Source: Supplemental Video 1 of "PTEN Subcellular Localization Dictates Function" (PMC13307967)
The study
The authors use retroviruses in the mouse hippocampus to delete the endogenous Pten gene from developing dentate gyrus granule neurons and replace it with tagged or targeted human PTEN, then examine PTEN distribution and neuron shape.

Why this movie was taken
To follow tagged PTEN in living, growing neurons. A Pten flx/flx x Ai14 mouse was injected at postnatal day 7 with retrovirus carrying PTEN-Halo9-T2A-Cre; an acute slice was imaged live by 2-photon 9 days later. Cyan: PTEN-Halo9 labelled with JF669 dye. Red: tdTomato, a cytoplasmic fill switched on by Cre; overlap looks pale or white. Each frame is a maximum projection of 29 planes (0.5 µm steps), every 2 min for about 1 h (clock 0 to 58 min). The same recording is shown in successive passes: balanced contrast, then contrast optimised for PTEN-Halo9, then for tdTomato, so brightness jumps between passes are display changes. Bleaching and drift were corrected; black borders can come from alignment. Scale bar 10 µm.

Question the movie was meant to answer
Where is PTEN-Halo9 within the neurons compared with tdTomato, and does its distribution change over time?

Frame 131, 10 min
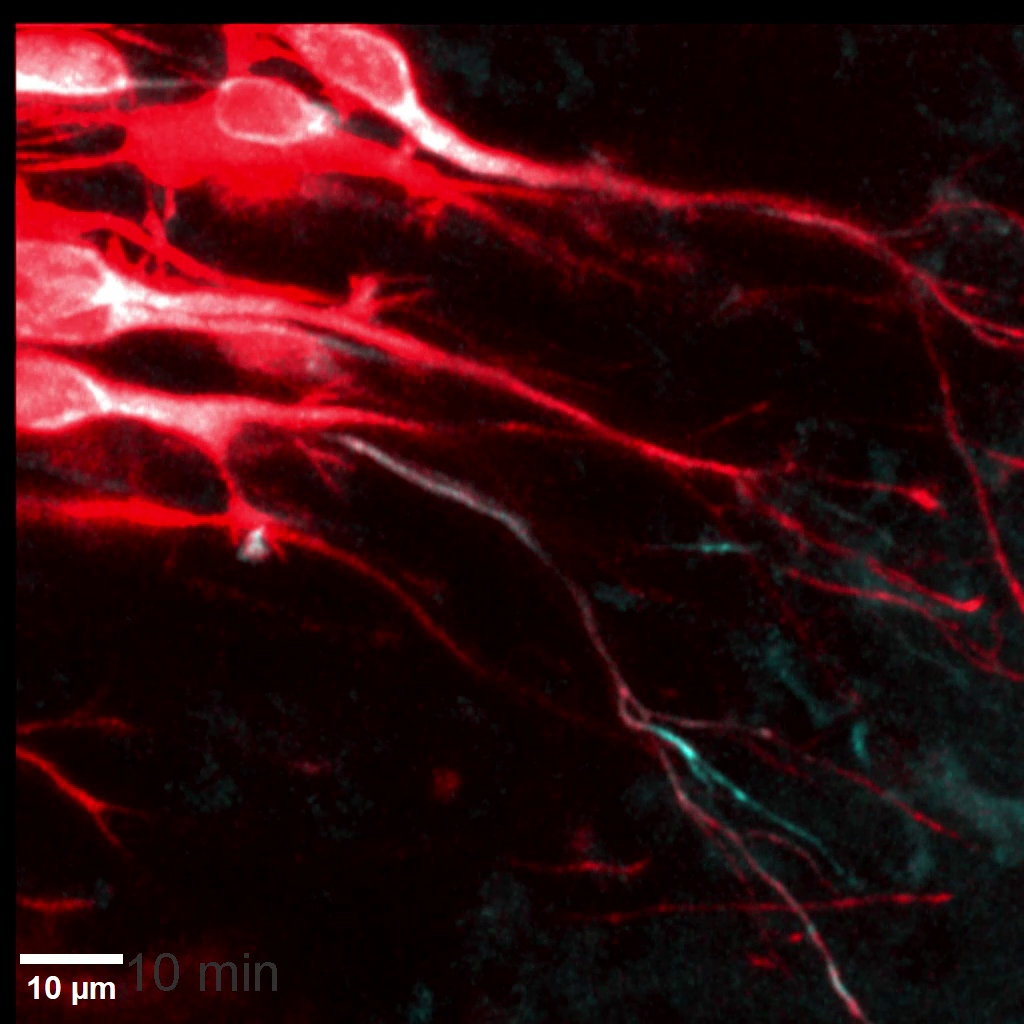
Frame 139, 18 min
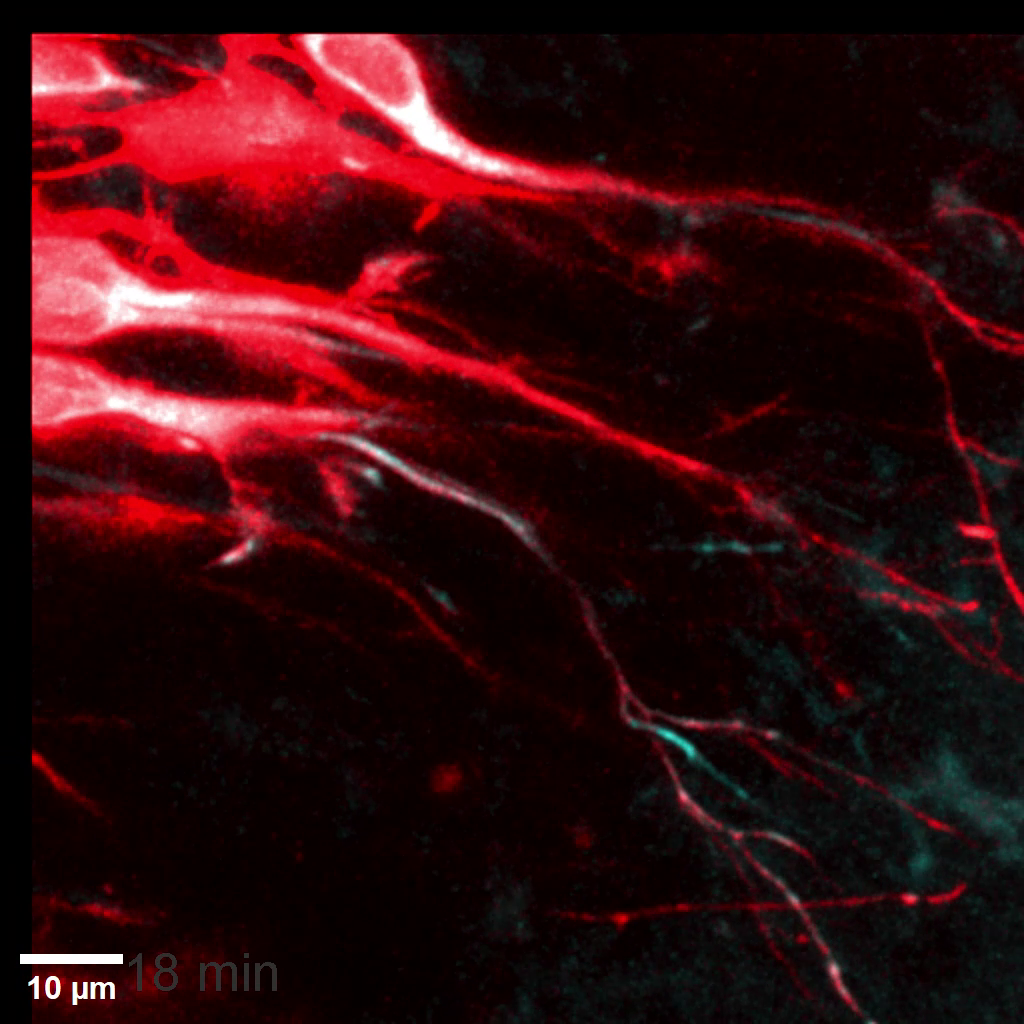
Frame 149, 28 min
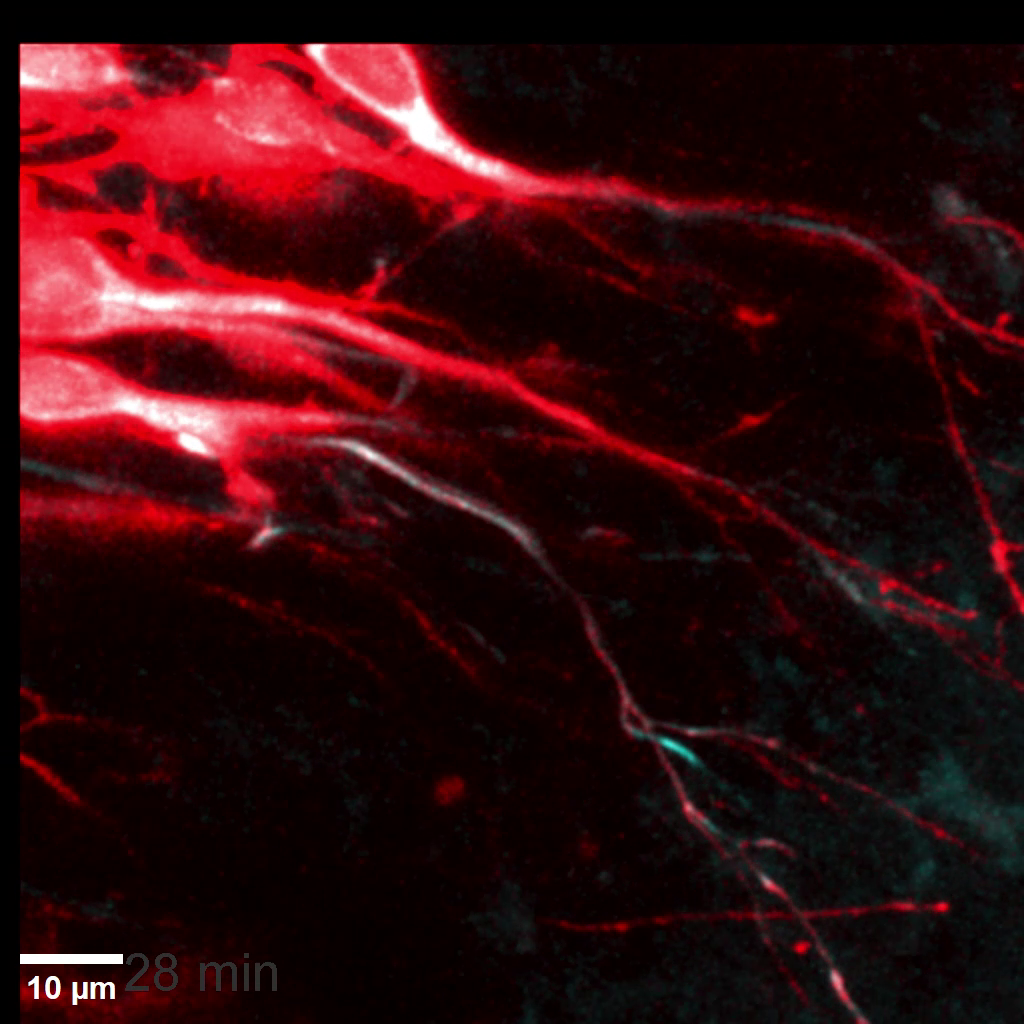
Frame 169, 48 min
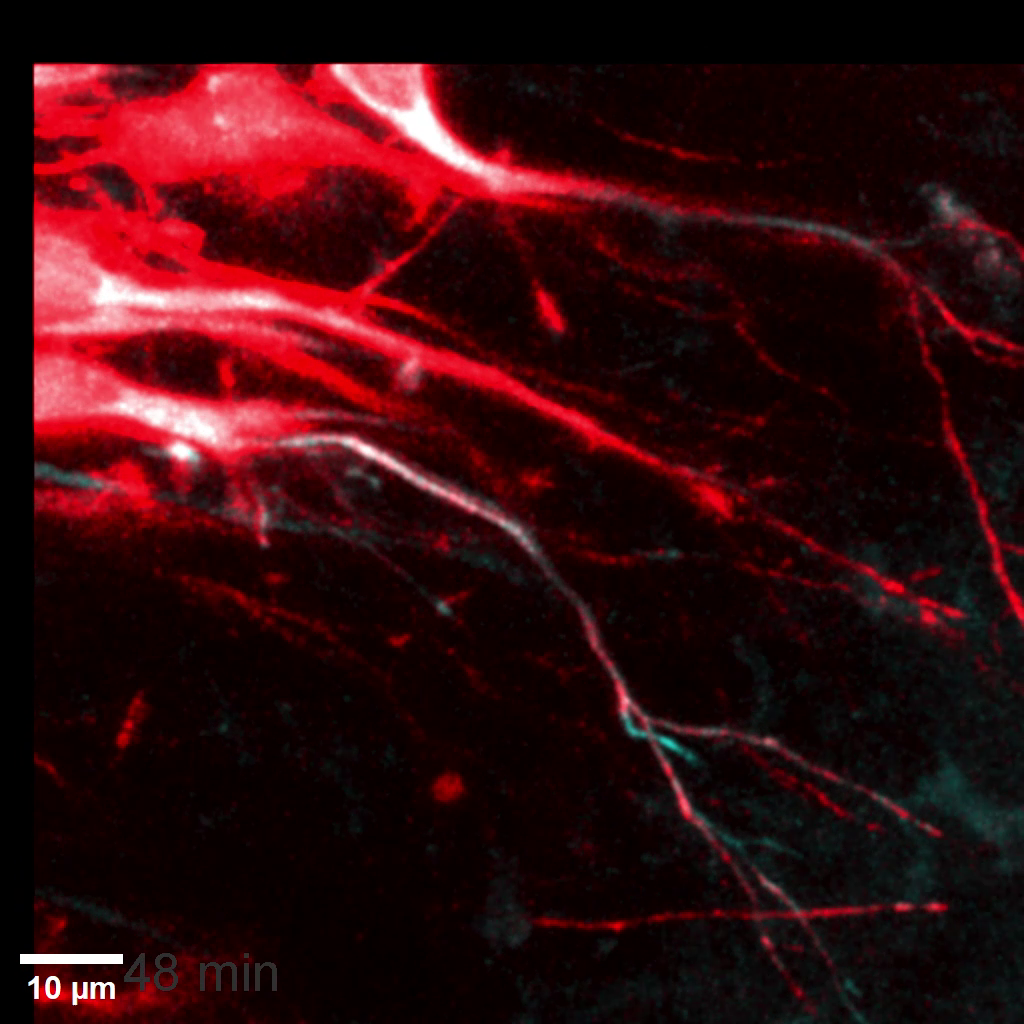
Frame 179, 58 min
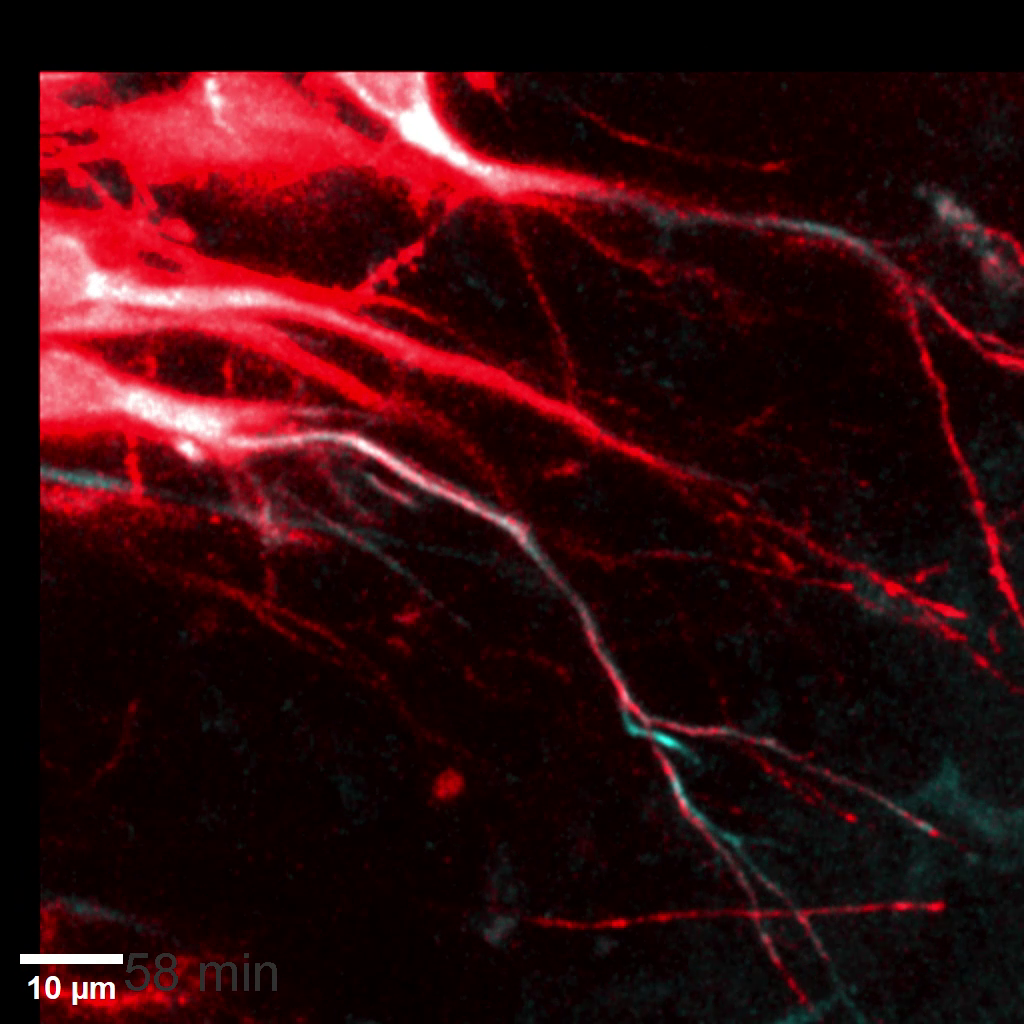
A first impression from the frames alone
One thin process may launch outward cytoplasmic swellings repeatedly, about every 16 min, with PTEN only faint in them. Seen: bulk moves outward from the trunk foot three times on this process. The fan becomes a bridging arm after about 18-20 min, a flared swelling starts at 34 min, and a spur that becomes a spiny knot starts at about 50 min. After the first passage the shaft is a thread, and after the third its lower part is thick and barbed. The earlier notes described each event but not the spacing. Established: actin-driven growth-cone-like waves are known in cultured hippocampal neurons. Inference: a local excitable actin system with a recovery time may keep re-using one site on a dendrite in tissue, and low PTEN may be permissive. Three onsets are too few to prove periodicity.

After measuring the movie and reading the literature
Two outward pulses along one thin neuronal process
In one thin side process of a young hippocampal neuron, a growing tip and then, about 17 minutes later, one travelling bulge moved outward along the same track at about 1 µm per minute; a third swelling at the base had not travelled when the movie ended, so no rhythm is shown.

The cause is untested: the movie has no actin or PIP3 marker, and single planes are not available. What can be counted is 2 of 3 claimed outward passages, on one process in one movie.

The first is a fan at the trunk foot that peaks at 12-14 min and advances to the upper dendrite by about 25 min, at 1.06 µm/min. No process was there beforehand, so this is a growing tip laying the process down; it meets a stub from the upper dendrite. A thread remains. Between 36 and 42 min a bulge crosses that thread at 1.41 µm/min, 16.8 min behind the first. At 50 min the base swells again, but the middle segment stays low until a late rise at 58 min. With one completed interval there is no evidence for a rhythm or a recovery time.

Drift is small and the one jump falls between pulses. Outward motion scores above reversed motion. Against specificity, 11 of 250 random lines score as high for two travelling ridges; some may be other moving processes, but the pattern is not extraordinary. A PTEN-bright branch splits from the redder arm at 20-26 min, so overlap of two processes remains possible.

The reader's statement on PTEN is half right. The first fan's base is PTEN-bright. In the travelling parts green rises at 15 and 16 of 17 positions, but its ratio to red, 0.55 and 0.45, is no higher than in two other processes and lower than in the trunk. In pulse 2 green and red are poorly matched in time. I therefore withdraw the idea that PTEN is carried by the pulses; equally, nothing shows that low PTEN permits them. Falling green/red at the base is largely shared by the trunk.

Two measured regions of the second movie show retraction and PTEN-bright condensation, not repeated pulses. One neighbouring process carries a single bulge.

The paper does not report the pulses in the text read or in Figures 1, 2 and 4; its remark on PTEN rising at growth-cone collisions may concern such fans. The nearest paper opened describes outward waves that widen neurites and raise a volume marker in cultured hippocampal neurons, including nascent dendrites; intervals elsewhere include 17 min. Speeds here are lower. My inference is one ordinary wave of this known kind; what is new is a single example on a side process of a granule neuron in acute slice.

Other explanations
1. Two processes crossing in projection (about 0.2). For: paired trunks overlap, and a PTEN-bright branch separates from the redder arm at 20-26 min; green and red are poorly matched in time in pulse 2 (0.43). Against: the second bulge follows the same thread with a lag varying by 0.8 min along it. Needs single planes.
2. Cytoplasm pushed in without an actin wave (about 0.15). tdTomato cannot separate it from a wave.
3. Focus or drift (about 0.05). Against: local shift at most 0.4 px, the one jump lies between pulses, and outward scores exceed reversed ones.
4. Contact response, noted by the authors as PTEN-Halo rising when a growth cone meets a shaft: may explain the bright first fan, not the second bulge.

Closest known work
Nearest, PMC4805541 (opened): same: outward waves that widen the neurite and raise a volume marker, 1-2 per hour, also in nascent dendrites; cites slice cultures. Differs: F-actin marked, cultured, 2-3 µm/min. LEFT AS NEW: one example on a fine side process of a dentate granule neuron in acute slice. PMC5741660 (opened): 2-3 per hour, 2-3 µm/min, seen with a membrane dye; cultured. PMC5372798 (opened): inter-wave interval depends on neurite width. PMC3737352 (opened): PIP3-rich waves at 6-8 µm/min. PMC13538037 (opened): somatic actin waves in embryonic cortical slice, 2.6 per hour. PMC5335612 (opened): newborn granule cells imaged once a day.

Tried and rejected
Three complete launches (third did not travel by the end); periodicity (one interval); pulse 1 as a wave on an existing shaft; PTEN faint throughout (first fan's base is bright); PTEN falling specifically between events (trunk falls too); my own earlier reading that PTEN rides with the pulses, withdrawn after control processes gave the same green/red and green and red peaks matched poorly in pulse 2; a whole-length centroid fit of pulse 2 failed (14 µm/min, r=0.12) and was replaced by peak tracking from 5.3 µm outward; random-line test gave 11 of 250 as high; two media-2 regions gave no repeat.

